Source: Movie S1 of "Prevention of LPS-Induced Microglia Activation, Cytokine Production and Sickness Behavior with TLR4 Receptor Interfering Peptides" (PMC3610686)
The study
The authors work on TLR4, the innate immune receptor for bacterial lipopolysaccharide (LPS), in the mouse brain. They use short cell-permeable peptides designed to interfere with binding between TLR4 and its adaptor MyD88, and study brain tissue, microglia and behaviour after LPS.

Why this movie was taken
To follow live microglia during LPS application, without peptide and in slices pre-incubated with the peptide Tat-MyD88. Acute brain slices come from CX3CR1-EGFP mice aged 21-40 days; EGFP marks microglia and is shown here in greyscale. Two-photon z-stacks (0.5 µm steps) were taken 50-100 µm deep, each taking about 1 min 18 s. LPS (40 µg/mL) is applied at t = 0; imaging is described up to 80 min. The file opens with a title card; how the two conditions are arranged or ordered, and which one the last frame shows, is not certain. The methods give a 64.5 µm square field, but it is unsure whether this applies here. No clock or scale bar is visible in the frames checked.

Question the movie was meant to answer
Does microglial shape change during LPS application, how and when, and does it differ with Tat-MyD88?

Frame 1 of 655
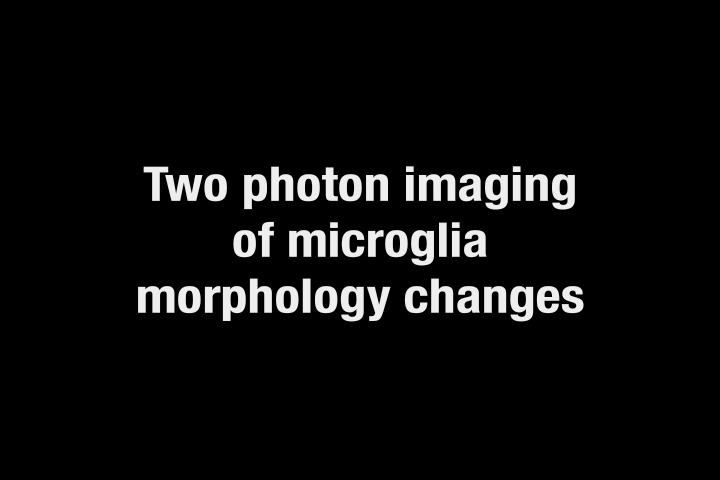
Microglia are the brain's resident macrophages, and in healthy tissue each one keeps a small soma nearly in place while thin, branched processes extend and retract through the surrounding parenchyma, driven largely by actin turnover. In these slices the Cx3cr1 promoter drives EGFP that fills the cytoplasm, so the signal will report cell shape, not TLR4 activity. In other work, LPS handed to TLR4 with MD-2 and CD14 brings the receptor's intracellular TIR domains together; these recruit MyD88, then IRAK kinases and TRAF6, leading to NF-κB and MAP kinase activation and cytokine production. TLR4 can also signal through TRIF, so blocking MyD88 need not silence every response.

The experiment asks whether LPS makes microglia remodel within about 80 minutes, by retracting or thickening processes or enlarging the soma, and whether Tat-MyD88, carried into cells by its Tat sequence, prevents this. Slicing itself injures tissue and releases ATP, which can attract processes through P2Y12, so early movement need not be due to LPS.

No cell is visible yet: the frame is a title card announcing microglial morphology changes. The starting state, ramified or already reactive, therefore remains unknown until the first tissue image.

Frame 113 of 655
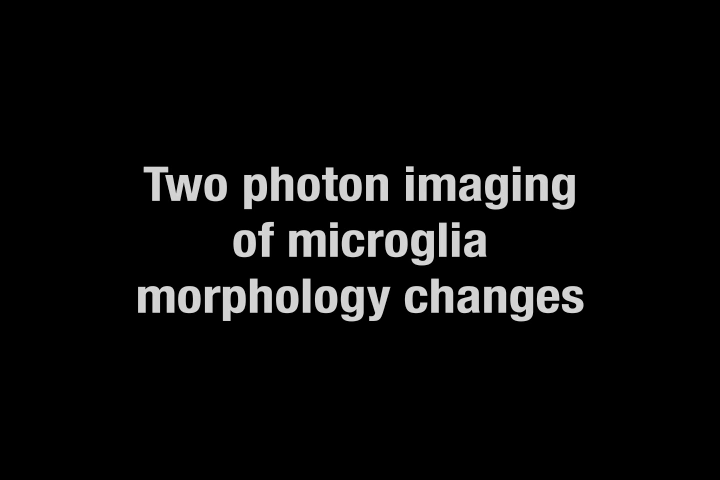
The microglia have still not come into view, so nothing can be said about their shape or behaviour: the title card persists and is only dimming, probably fading toward the first tissue images. These 113 frames therefore count as no LPS exposure, and the cells' response cannot be timed from the start of the file.

When the cells appear, the first image will matter most. Microglia with small somata and fine, branched arbors would suggest a surveying state despite slicing, whereas short, thick processes would suggest that slice injury had already activated them, leaving less room for LPS, or for Tat-MyD88, to make a visible difference.

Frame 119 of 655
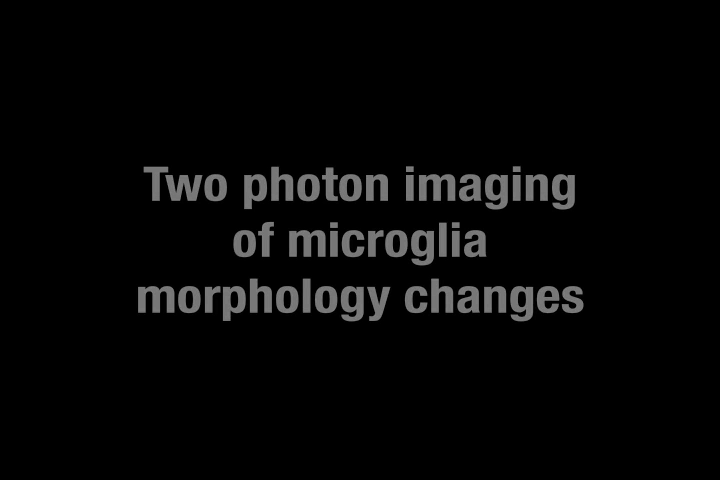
The microglia remain out of view, so this interval adds nothing about their shape or their response to LPS: only the title is fading further, and its dimming is an editing transition, not a loss of EGFP signal. That supports the earlier reading that tissue images are close, but the starting state of the cells is still unknown.

One point will help in reading those images. Each z-stack takes about 78 seconds, while in other work microglial process tips move at roughly one to a few micrometres per minute. Successive stacks should therefore catch the steady extension or withdrawal of a branch, but may miss the briefest filopodial probing. If transcription through NF-κB is needed for remodelling, shape change would probably build over tens of minutes; a response within the first few stacks would point instead to faster signalling to actin, or to purines released by injury.

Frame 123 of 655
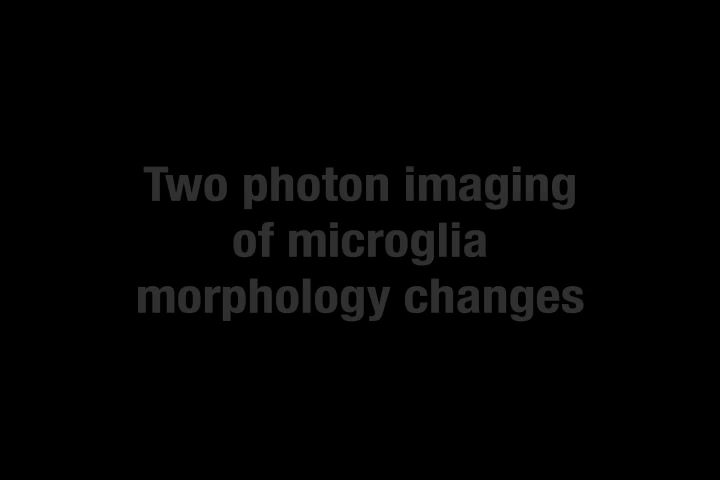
The microglia are still out of view, so their starting shape and any response to LPS remain unknown; the title has almost faded out and no EGFP-filled soma or process shows through behind it. This interval therefore neither supports nor weakens any of the explanations set out so far.

One caution applies to the comparison to come. Microglia differ from cell to cell in arbor size and in how close they lie to the cut surface, and a field of about 64.5 µm, if that applies here, would hold only one or a few of them. Each cell is therefore best judged against its own first image: a difference in shape between an untreated and a Tat-MyD88 cell at the outset could be ordinary variation, whereas a different course of change after LPS would bear more directly on MyD88 signalling.

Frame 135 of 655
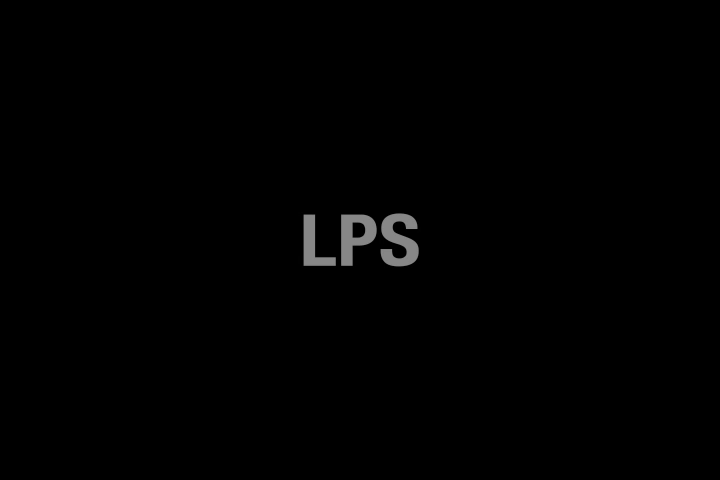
The first microglia to appear will probably be the ones given LPS without peptide, because a new card reading only "LPS" has replaced the title; no cell is visible yet, so their starting shape is still unknown. My earlier expectation that tissue would follow the title directly was wrong, since this condition label comes first.

If the label means LPS alone, TLR4 in these cells should be free to recruit MyD88, and the coming sequence sets the response against which Tat-MyD88 is judged. It cannot by itself show that LPS is the cause: slice injury, purines, or light exposure during repeated stacks could also remodel processes, and an LPS-free slice would be needed to separate them. LPS must also diffuse 50-100 µm into the tissue, so the cells probably meet it gradually, some minutes after t = 0.

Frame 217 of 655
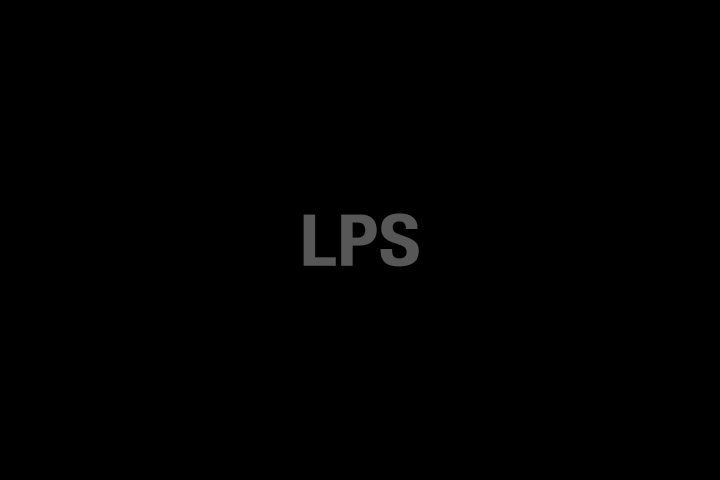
The microglia are still out of view, so their starting shape and their response to LPS remain unknown. The "LPS" label reached full strength and is now fading, and no EGFP-filled soma or process shows behind it. None of this interval counts as time the cells spent in LPS.

One further point will help in reading the first sequence. EGFP is free in the cytoplasm, so a microglia that truly withdraws its branches should carry that cytoplasm back, leaving shorter or thicker processes and probably a larger or brighter soma. Bleaching from repeated stacks would instead dim soma and branches together, with the finest branches dropping below detection first, and could pass for retraction. A branch could also seem to vanish by leaving the imaged depth. Loss of thin processes alone would therefore be weaker evidence of an LPS response than loss accompanied by growth of the soma.

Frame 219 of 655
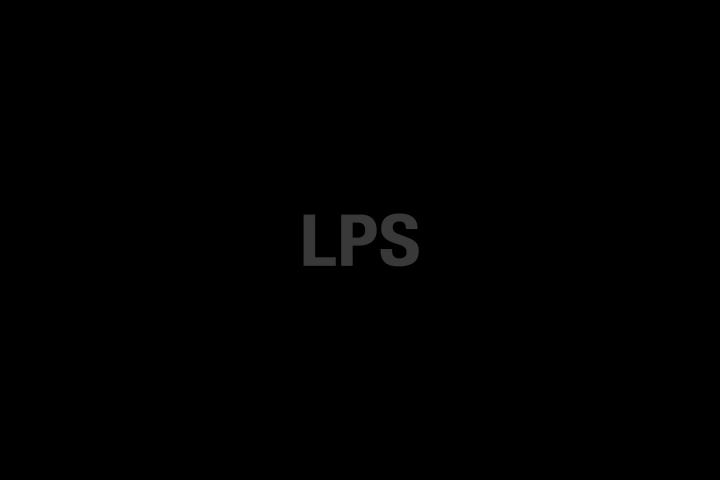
The microglia have still not appeared: only the "LPS" label has dimmed further, with no soma or process behind it, so these two frames say nothing about the cells' starting shape or their response to LPS.

While waiting, it is worth separating two things that both count as "change" in these cells. A surveying microglia is never still, because its branch tips extend and retract even when its overall territory stays the same. Movement between stacks would therefore not show an LPS response by itself. A net shift would: more withdrawal than extension over many stacks, a shrinking arbor, or a soma that keeps enlarging. If LPS acts through TLR4 and MyD88, such a shift would probably grow with exposure, whereas a reaction to slicing might already be under way in the first image and could settle with time.

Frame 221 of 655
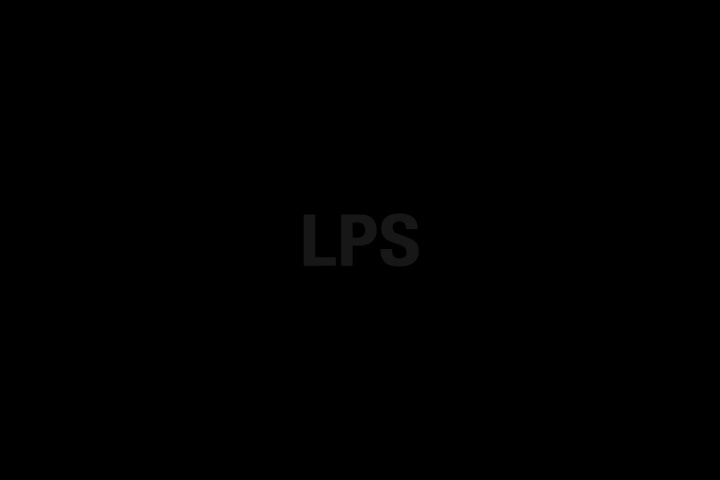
The microglia are still out of view, and nothing has been learned about their shape or their response to LPS: the condition label is almost gone, and even with the frame brightened no EGFP-filled soma or process lies behind it.

The dose is worth keeping in mind for the images to come. In other work, cultured microglia respond through TLR4 to nanograms of LPS per millilitre, so 40 µg/mL should leave plenty of ligand even if only part of it penetrates the slice. At such a dose, LPS or lipoproteins contaminating it could also act outside TLR4, for instance on TLR2, which signals through MyD88 as well. A difference with Tat-MyD88 would therefore point to MyD88-dependent signalling more securely than to TLR4 alone, unless the peptide proves selective for TLR4.

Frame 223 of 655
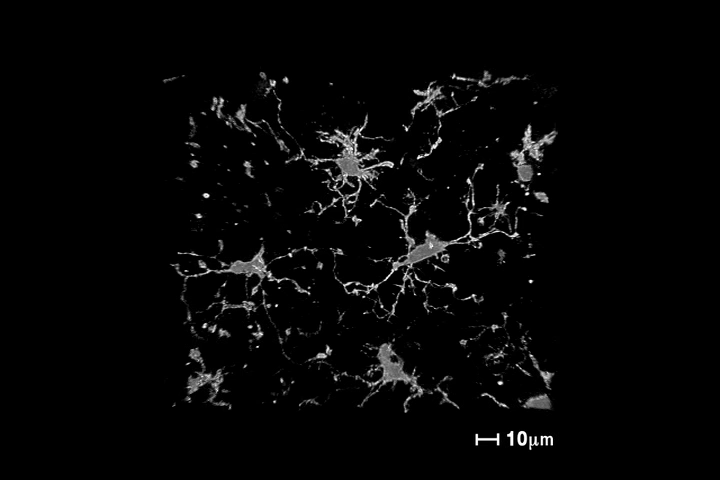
The microglia come into view as mostly ramified cells, so slicing has not collapsed their arbors and there is plenty of process for LPS to remodel. EGFP fills somata and branches: the central cell has an elongated soma and thin, forked processes reaching roughly 40 µm, and the cell to its left is similarly branched. They are not uniform, though. The upper cell carries a dense crown of short processes, and the lower one has a broad, irregular soma with a dark cavity, perhaps a vacuole or phagosome. Swollen tips and a small ring beside the central soma could be phagocytic cups, possibly engaging slice debris, so some cells may already be partly activated.

The scale bar implies a field of about 180 µm, correcting my earlier caution that only one or a few cells might fit. With no clock, this is probably the start of LPS exposure, and one image cannot yet show a response.

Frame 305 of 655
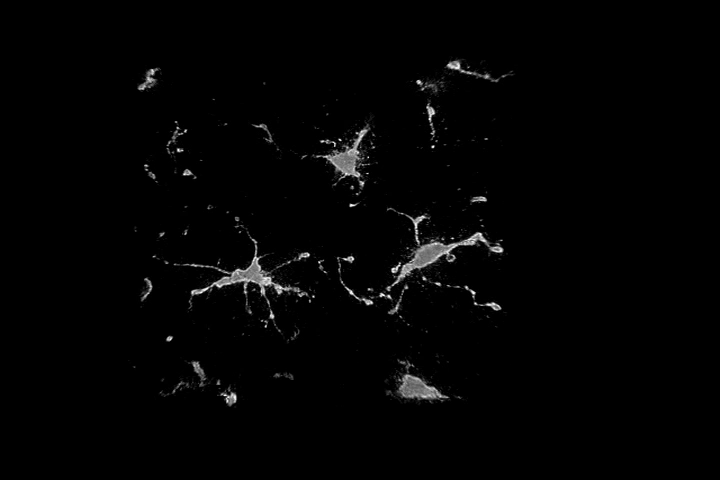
The microglia shift from a ramified toward a simplified shape: branch loss outpaces growth, probably through actin remodelling. The left cell shows retraction best. Its long lower process starts beaded and nearly 50 µm long, reaching toward the lower cell, thickens, then draws back steadily to about half that length. The upper cell briefly sends a finely branched process toward the central one, clear in a single image and mostly gone in the next. Its crown then thins, and its branch length within about 28 µm falls by about half. The central cell loses its lower branches and the tips of its fork, while beads and swollen tips appear on what remains.

The sharpest loss follows in one step, between two successive images. At that step the field jumps, neighbours at the lower edge leave it or are cropped, and the somata move relative to each other by up to about 5 µm. A gap in time or a change of depth could therefore exaggerate it. The gradual loss before the jump is the sounder evidence, because somata keep their brightness and do not clearly enlarge.

This fits a delayed LPS response through TLR4–MyD88, but slice stress or phototoxicity could contribute. The ring beside the central soma persists, weakening my suggestion of a transient phagocytic cup.

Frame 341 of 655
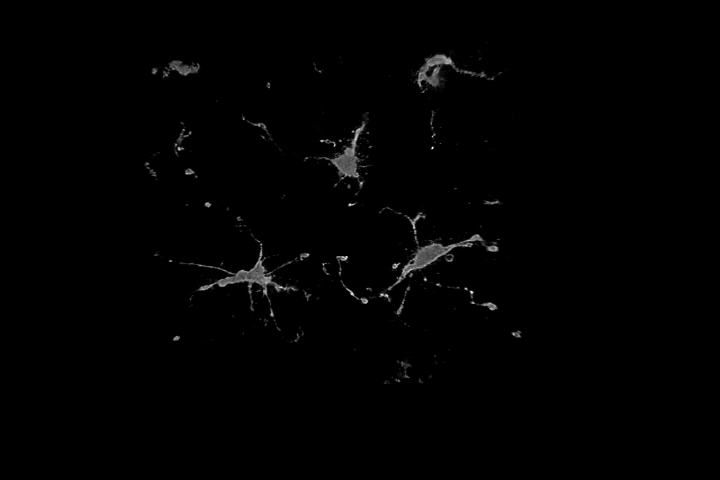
The microglia have almost stopped moving: the three best-resolved cells hold the same simplified arbors, down to individual beads, bulbs, swellings and the ring beside the central soma. Once each cell is aligned to itself, only about 0-2% of its arbor appears or disappears from one image to the next, against several percent each way during most of the earlier sequence. This is more than a halt in net pruning. Surveillance itself, the constant extension and withdrawal of branch tips, has nearly ceased, so actin turnover in the processes is probably low rather than balanced.

In other work, basal process motility was reduced in acute slices taken 2 h after LPS injection (cited in PMC4634193), and blocking the potassium channel THIK-1 retracts processes and slows surveillance (PMC5783715). LPS could act through such a route, but a slice in failing health, light damage, or images taken closer together could look the same. The images are not simply repeated, because the field around the cells keeps shifting.

The lower cell holds its shape and is then cropped as the field shifts, while a curved soma with a dark cavity comes back into view at the opposite edge. Somata and branches dim together and the bristly halos fade, so the loss of the faintest twigs is partly lost signal, and some "filopodia" may have been noise.

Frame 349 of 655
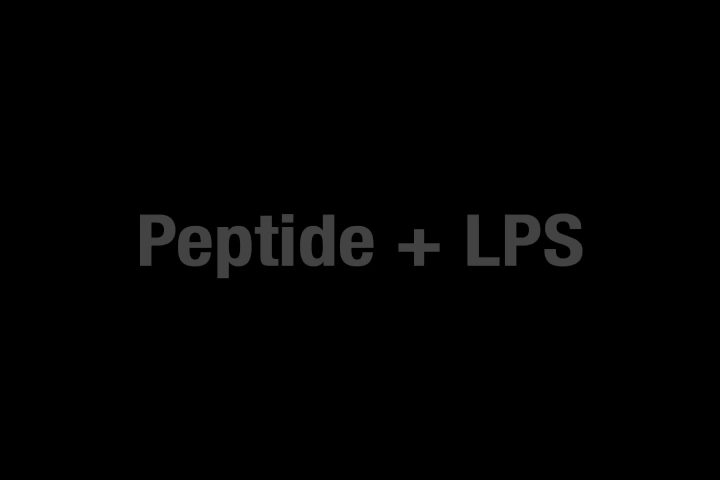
The microglia given LPS alone leave view simplified and nearly motionless. Their somata are intact and they keep several long processes, so they have not become amoeboid. The movie does not show whether they would have done so later, re-extended their branches, or were failing. The new card, "Peptide + LPS", supports the earlier reading that the first sequence had no peptide. It also makes the next cells probably those pre-incubated with Tat-MyD88, although the card does not name the peptide.

In these cells the peptide should already be in the cytoplasm when LPS arrives, where it is designed to interfere with MyD88 binding to TLR4. If that step drives the pruning and the loss of motility, their arbors should keep turning over with little net loss. Similar pruning and arrest would point to slice stress, light exposure, TRIF signalling or incomplete block. Even preserved arbors would not exclude a nonspecific Tat effect without a control peptide.

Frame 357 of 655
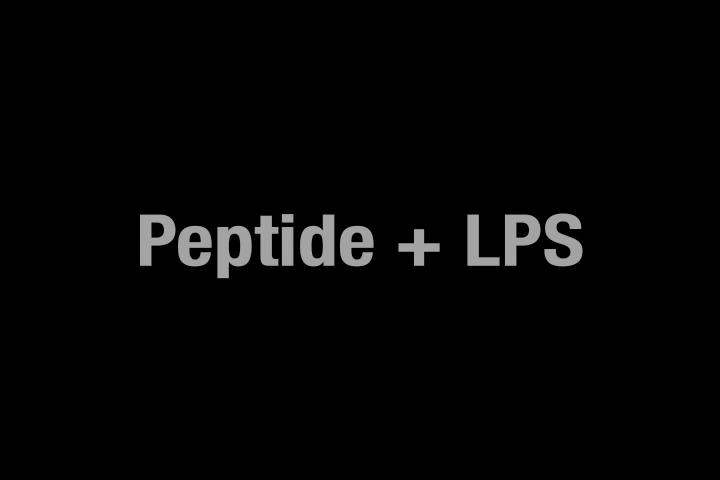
The peptide-treated microglia have not yet appeared: only the "Peptide + LPS" label has brightened, with no EGFP-filled soma or process behind it, so their starting arbor and their response to LPS are both still unknown.

One point bears on how to read them. Tat carries its cargo into most cell types, so the peptide probably enters neurons and astrocytes as well as microglia. MyD88 also serves the IL-1 receptor, through which cytokines released early in a response can amplify it. If these microglia keep their branches, the block could therefore lie within the microglia themselves, in neighbouring cells that signal to them, or, if the peptide is not selective for TLR4, in that secondary IL-1 loop. EGFP shows only the shape that results, and cannot tell which of these is at work.

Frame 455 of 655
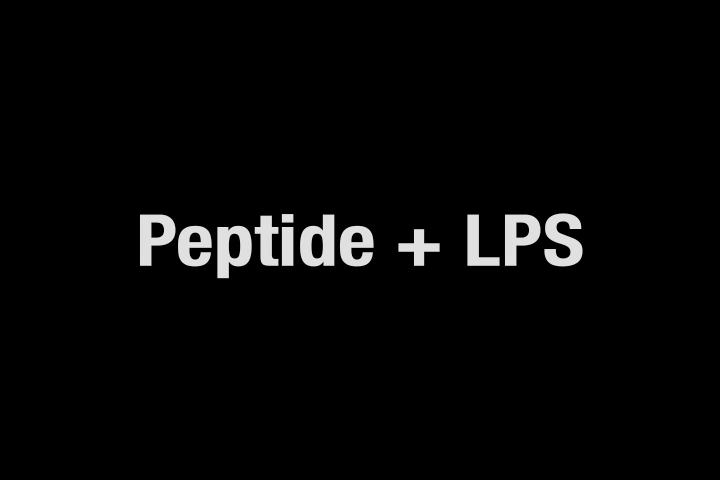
The peptide-treated microglia are still out of view, so their starting arbor and their response to LPS remain unknown. The "Peptide + LPS" label reached full strength and has just begun to dim, with no EGFP-filled soma or process behind it, and none of this interval counts as LPS exposure.

The LPS-only cells suggest a sharper test. One of them briefly sent out a long process, branches then drew back over many images, and finally the arbors nearly stopped moving. In other work, directed outgrowth toward ATP depends on P2Y12, whereas everyday surveillance and ramification do not and depend on THIK-1 (PMC5783715). If TLR4–MyD88 drives the pruning and arrest, the peptide should weaken both and leave surveillance running. If the cells were motionless from the start, a general effect on motility or cell health would become more likely. Because the changes built up late, the peptide-treated cells must be followed for a similar exposure before preserved branches can count as protection.

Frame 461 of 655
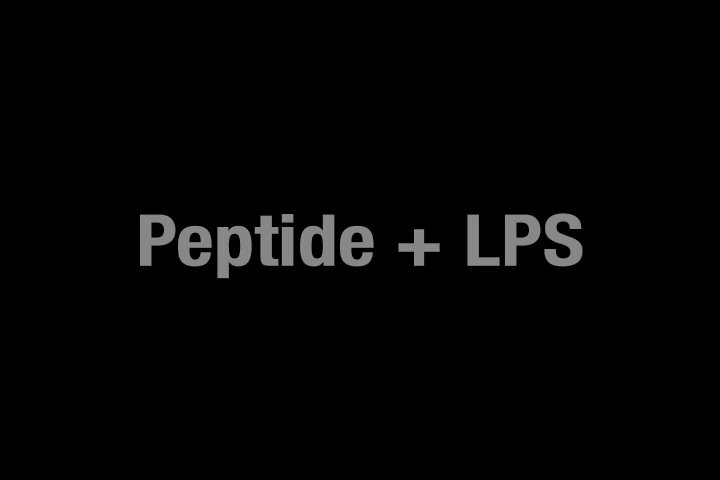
The peptide-treated microglia are still out of view: the "Peptide + LPS" label has only dimmed further, with no EGFP-filled soma or process behind it. Their starting shape and their response to LPS remain unknown, and these frames count as no exposure.

Their first image will carry information of its own, because the peptide has been in the slice since before LPS. Tat is strongly positively charged, and in other work Tat-derived sequences can disturb membranes or stress cells. Already stubby, swollen or beaded processes would therefore suggest that the peptide or the slice itself had altered the cells, whereas fine, branched arbors would suggest they tolerated it. Positively charged peptides can also bind the negatively charged lipid A of LPS, so any peptide left outside cells might blunt the response before TLR4 is engaged, without touching MyD88 at all.

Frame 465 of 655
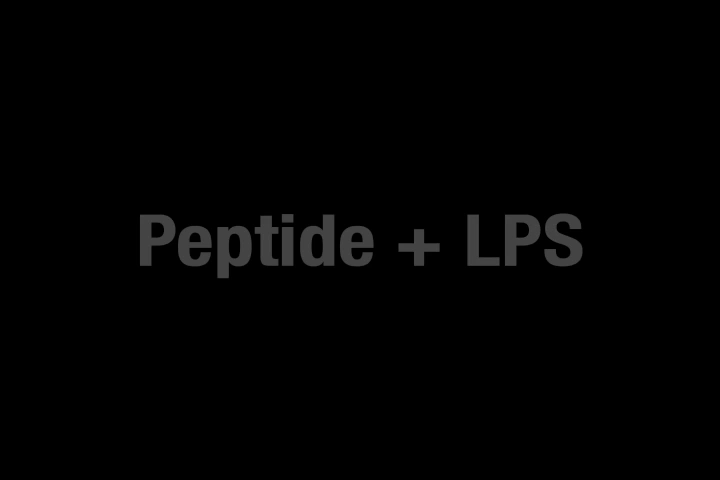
The peptide-treated microglia are still out of view. Only the "Peptide + LPS" label has faded further, with no EGFP-filled soma or process behind it, so their starting arbor and their response to LPS remain unknown.

The timing of any pruning will matter as well as its extent. In other work, TLR4 signals through MyD88 from the plasma membrane within minutes, whereas the TRIF branch follows after the receptor is taken into endosomes and drives a later wave of NF-κB activity. If Tat-MyD88 blocks only the first route, these cells might prune later or more weakly rather than not at all. Pruning that matched the LPS-only cells in both timing and extent would instead suggest that the peptide failed to block the step, or that slice stress or light exposure drove the change in both slices.

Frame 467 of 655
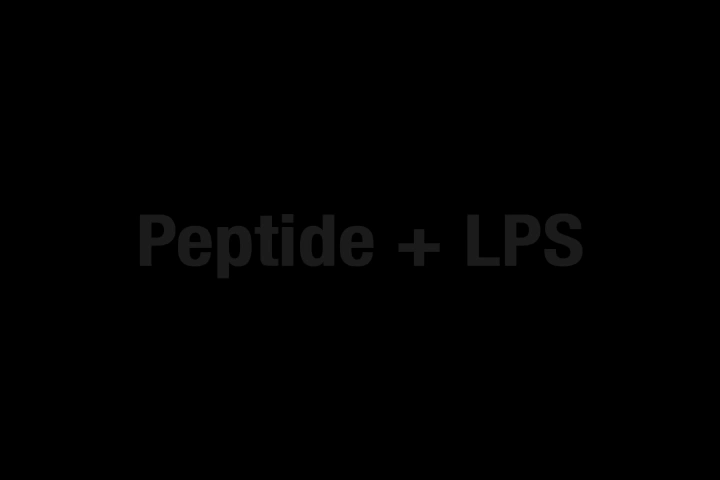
The peptide-treated microglia are still out of view. The "Peptide + LPS" label is almost gone, and even with the frame brightened no EGFP-filled soma or process lies behind it, so their starting arbor and their response to LPS remain unknown.

How complete any protection looks will need careful reading. In other work, MyD88 assembles with IRAK kinases into a small multi-protein complex, the Myddosome, so signalling may switch on sharply once enough adaptors gather at the receptor. A competing peptide must therefore be abundant enough in each cell to keep assembly below that point, and Tat uptake probably varies with depth and from cell to cell. Some microglia might then keep their branches while neighbours prune. Such a mixed outcome would fit partial block, but with so few cells in view it could equally be ordinary variation.

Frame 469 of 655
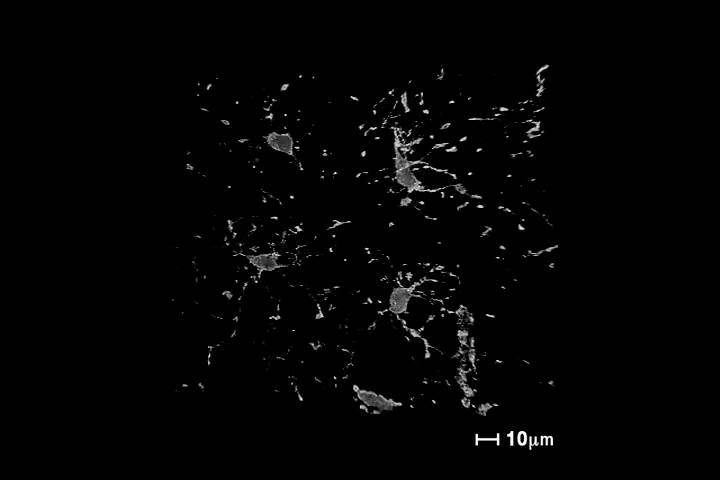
The microglia in the peptide slice enter view mostly ramified, so Tat-MyD88 pre-incubation, if that is this slice, has not collapsed their arbors, which weakens my concern about gross Tat toxicity. Three cells have compact somata about 10-13 µm across. The upper right one carries a thick main process and several branches reaching about 30 µm, the lower right one has a branched crown and a forked lower process, and the left one has fine branches with a longer, interrupted process below.

The cells are again not uniform. The upper left cell has only one or two short stubs, and the lowest has a lumpy soma with almost no branches, so both may be partly activated or cut off by the imaged depth. The irregular column beside the lower right cell could be a perivascular macrophage along a capillary.

Many branches appear as fragments, probably thin segments below the display threshold rather than beading. This is probably near the start of LPS, and one image cannot show protection.

